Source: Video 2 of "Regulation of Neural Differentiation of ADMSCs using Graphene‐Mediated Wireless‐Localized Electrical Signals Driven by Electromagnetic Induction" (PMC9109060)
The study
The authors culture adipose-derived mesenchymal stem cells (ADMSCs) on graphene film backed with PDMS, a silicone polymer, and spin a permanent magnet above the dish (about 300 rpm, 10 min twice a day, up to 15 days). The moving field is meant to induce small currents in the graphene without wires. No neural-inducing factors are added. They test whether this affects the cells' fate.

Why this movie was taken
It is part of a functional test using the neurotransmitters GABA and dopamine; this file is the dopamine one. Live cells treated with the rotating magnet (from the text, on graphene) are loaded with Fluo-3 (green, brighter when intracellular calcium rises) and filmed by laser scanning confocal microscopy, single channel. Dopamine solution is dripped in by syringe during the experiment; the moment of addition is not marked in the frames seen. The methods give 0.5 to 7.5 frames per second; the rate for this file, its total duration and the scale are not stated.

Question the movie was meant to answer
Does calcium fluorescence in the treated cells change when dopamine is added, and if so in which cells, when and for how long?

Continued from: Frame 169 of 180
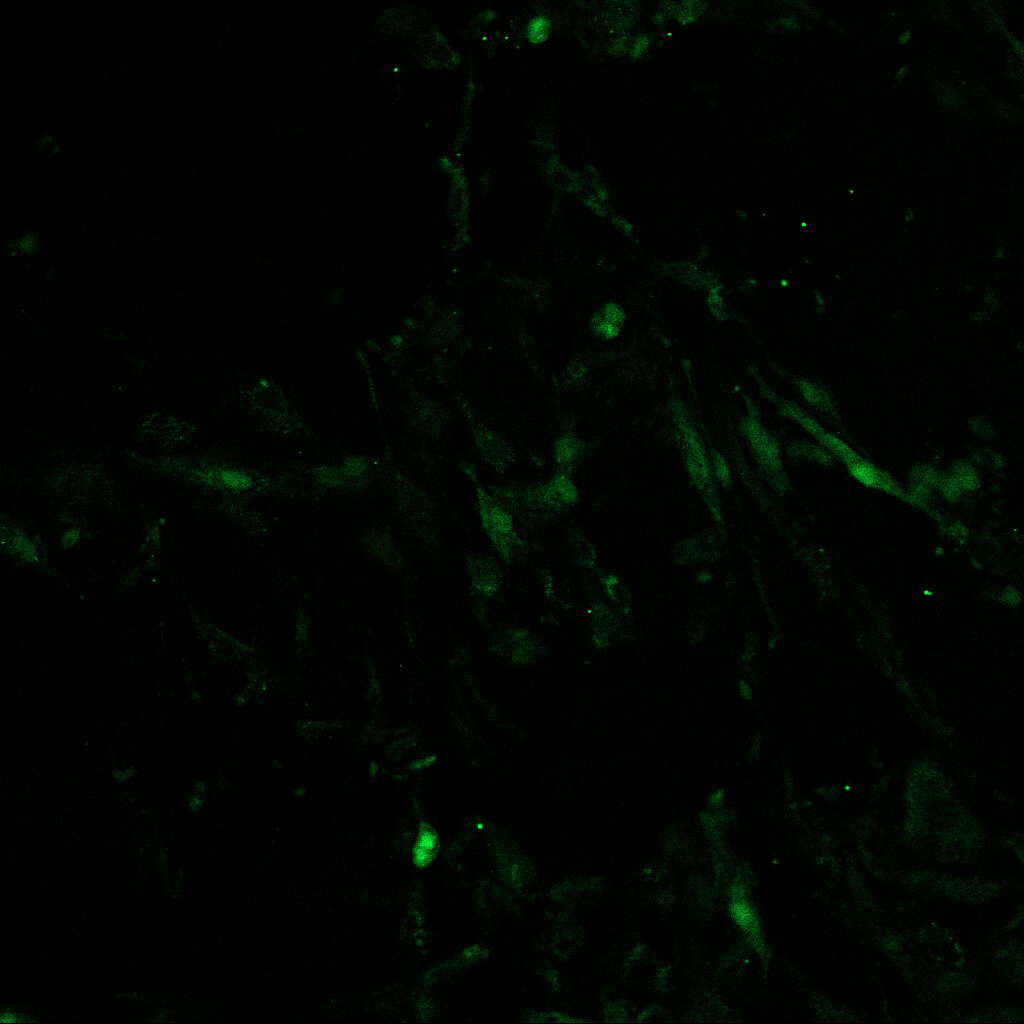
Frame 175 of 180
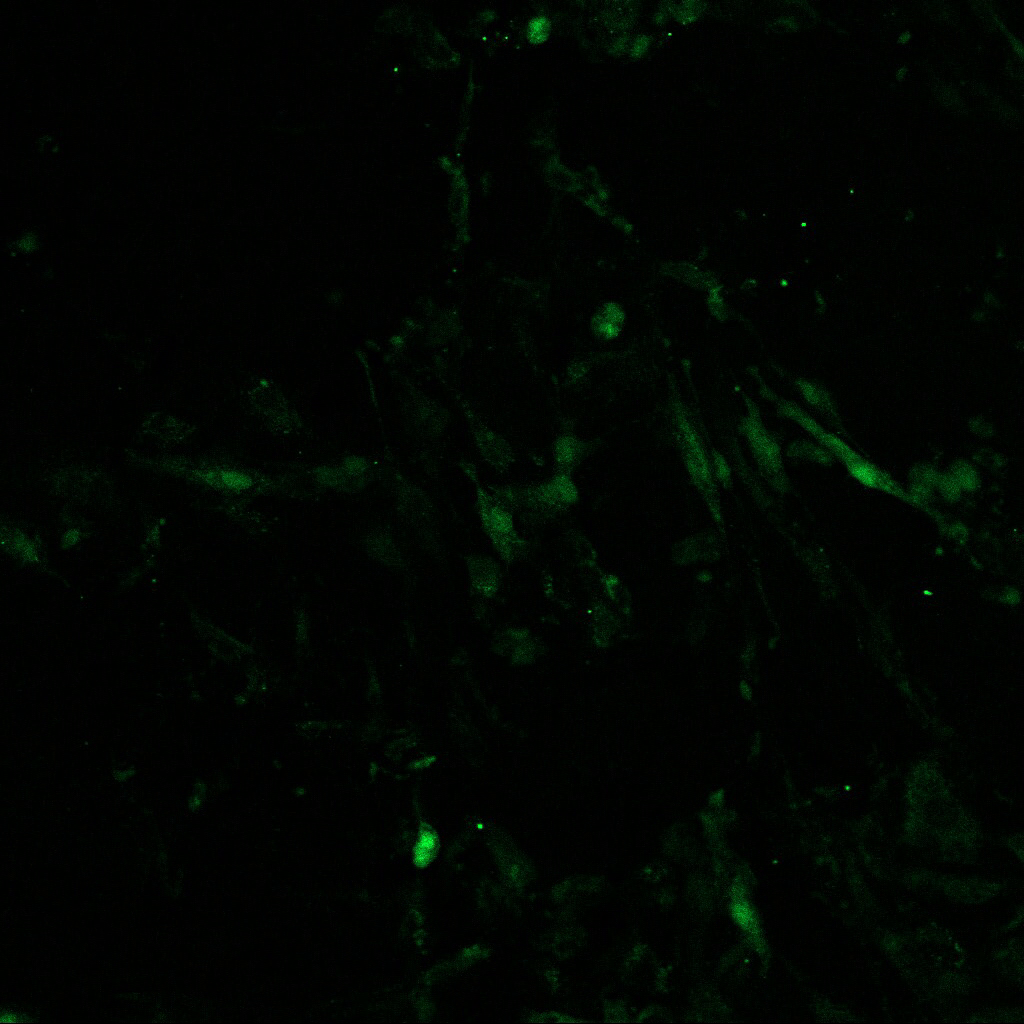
The cells change almost nothing over the one new scan in this interval. The small cell beside the long spindle cell edges down again, to about 1.15 times its starting Fluo-3 signal, so its recovery is still incomplete relative to its dimming neighbours. The slight flicker in the faint broad cells has no onset or direction and fits scan noise.

The parallel spindle cells have shown no transient in 29 scan steps, about 4 to 58 s. Their neuron-like outline is therefore not matched by visible spontaneous calcium activity, and the clearest rise came from a shorter neighbour. Excitable neurons often show calcium transients when they fire, because depolarization opens voltage-gated calcium channels. These cells may lack enough such channels, or may simply not be depolarized; a high-potassium challenge would help separate the two.

This scan is held to the end of the file, so no later response can appear.

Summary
Resting cells keep cytosolic calcium low by pumping it out and into the ER. If dopamine receptors couple to phospholipase C or calcium channels, calcium can rise and Fluo-3 brightens. The magnet-treated stem cells are a mix of slender spindle cells, broad faint cells and rounded cells. The file holds only 30 distinct scans, each shown six times, or about 4 to 58 s if the stated rates refer to scans.

One small cell beside the long spindle cell runs through a slow calcium transient. It climbs from the first scans, peaks at about 1.9 times its starting signal around frames 61 to 90, and falls to about 1.15 times by the end. A faint cell at the field edge shows a smaller one, rising over frames 43 to 54 and gone by about frame 145. The rest show no shared rise and no wave. Most cells fade steadily to about 68% of their start, probably by bleaching or dye leakage.

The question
This movie answers only partly. Calcium does rise and recover in one cell clearly and in a second more weakly, but not across the population. The two differ in onset, speed and size. The first is already rising as recording begins, so it has no flat baseline. Dopamine's addition is unmarked and the field is never jolted, whereas the companion GABA movie shows a brief early jolt. A gentle drip, a drip before filming, or one that came too late would all fit. Spontaneous activity is a strong alternative: undifferentiated adipose stem cells oscillate out of step, about 82 s apart on average (PMC4999807), each oscillation lasting around 2 minutes (PMC5397732). A strong, sustained response in most cells is absent. Events shorter than one scan could be missed, and neither cAMP-linked receptors nor neuronal fate is tested.

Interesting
1. One cell signals while the spindle cell it touches stays silent. Its outline is stable and its core and processes brighten together, so a true calcium transient is likely (moderate to high confidence); whether dopamine caused it is unknown. Repeats with vehicle, a dopamine receptor blocker and a marked addition time would tell.

2. Other cells drift in opposite directions. A compact cell against another spindle falls to about 42% of its start, and a round cell in the central group creeps up by about 20% late on. Slow calcium change or local focus shifts could explain both (low confidence). Z-stacks with a ratiometric dye such as Fura-2 would separate them.

3. A process outlasts its rounded tip. A dark, unstained body drifts over the process and stops against the swelling, which drops to a quarter of its signal by about frame 67 and leaves a small remnant, while the process reappears intact. Covering or displacement is likelier than bleb collapse (moderate confidence). Transmitted light would show what the dark body is.

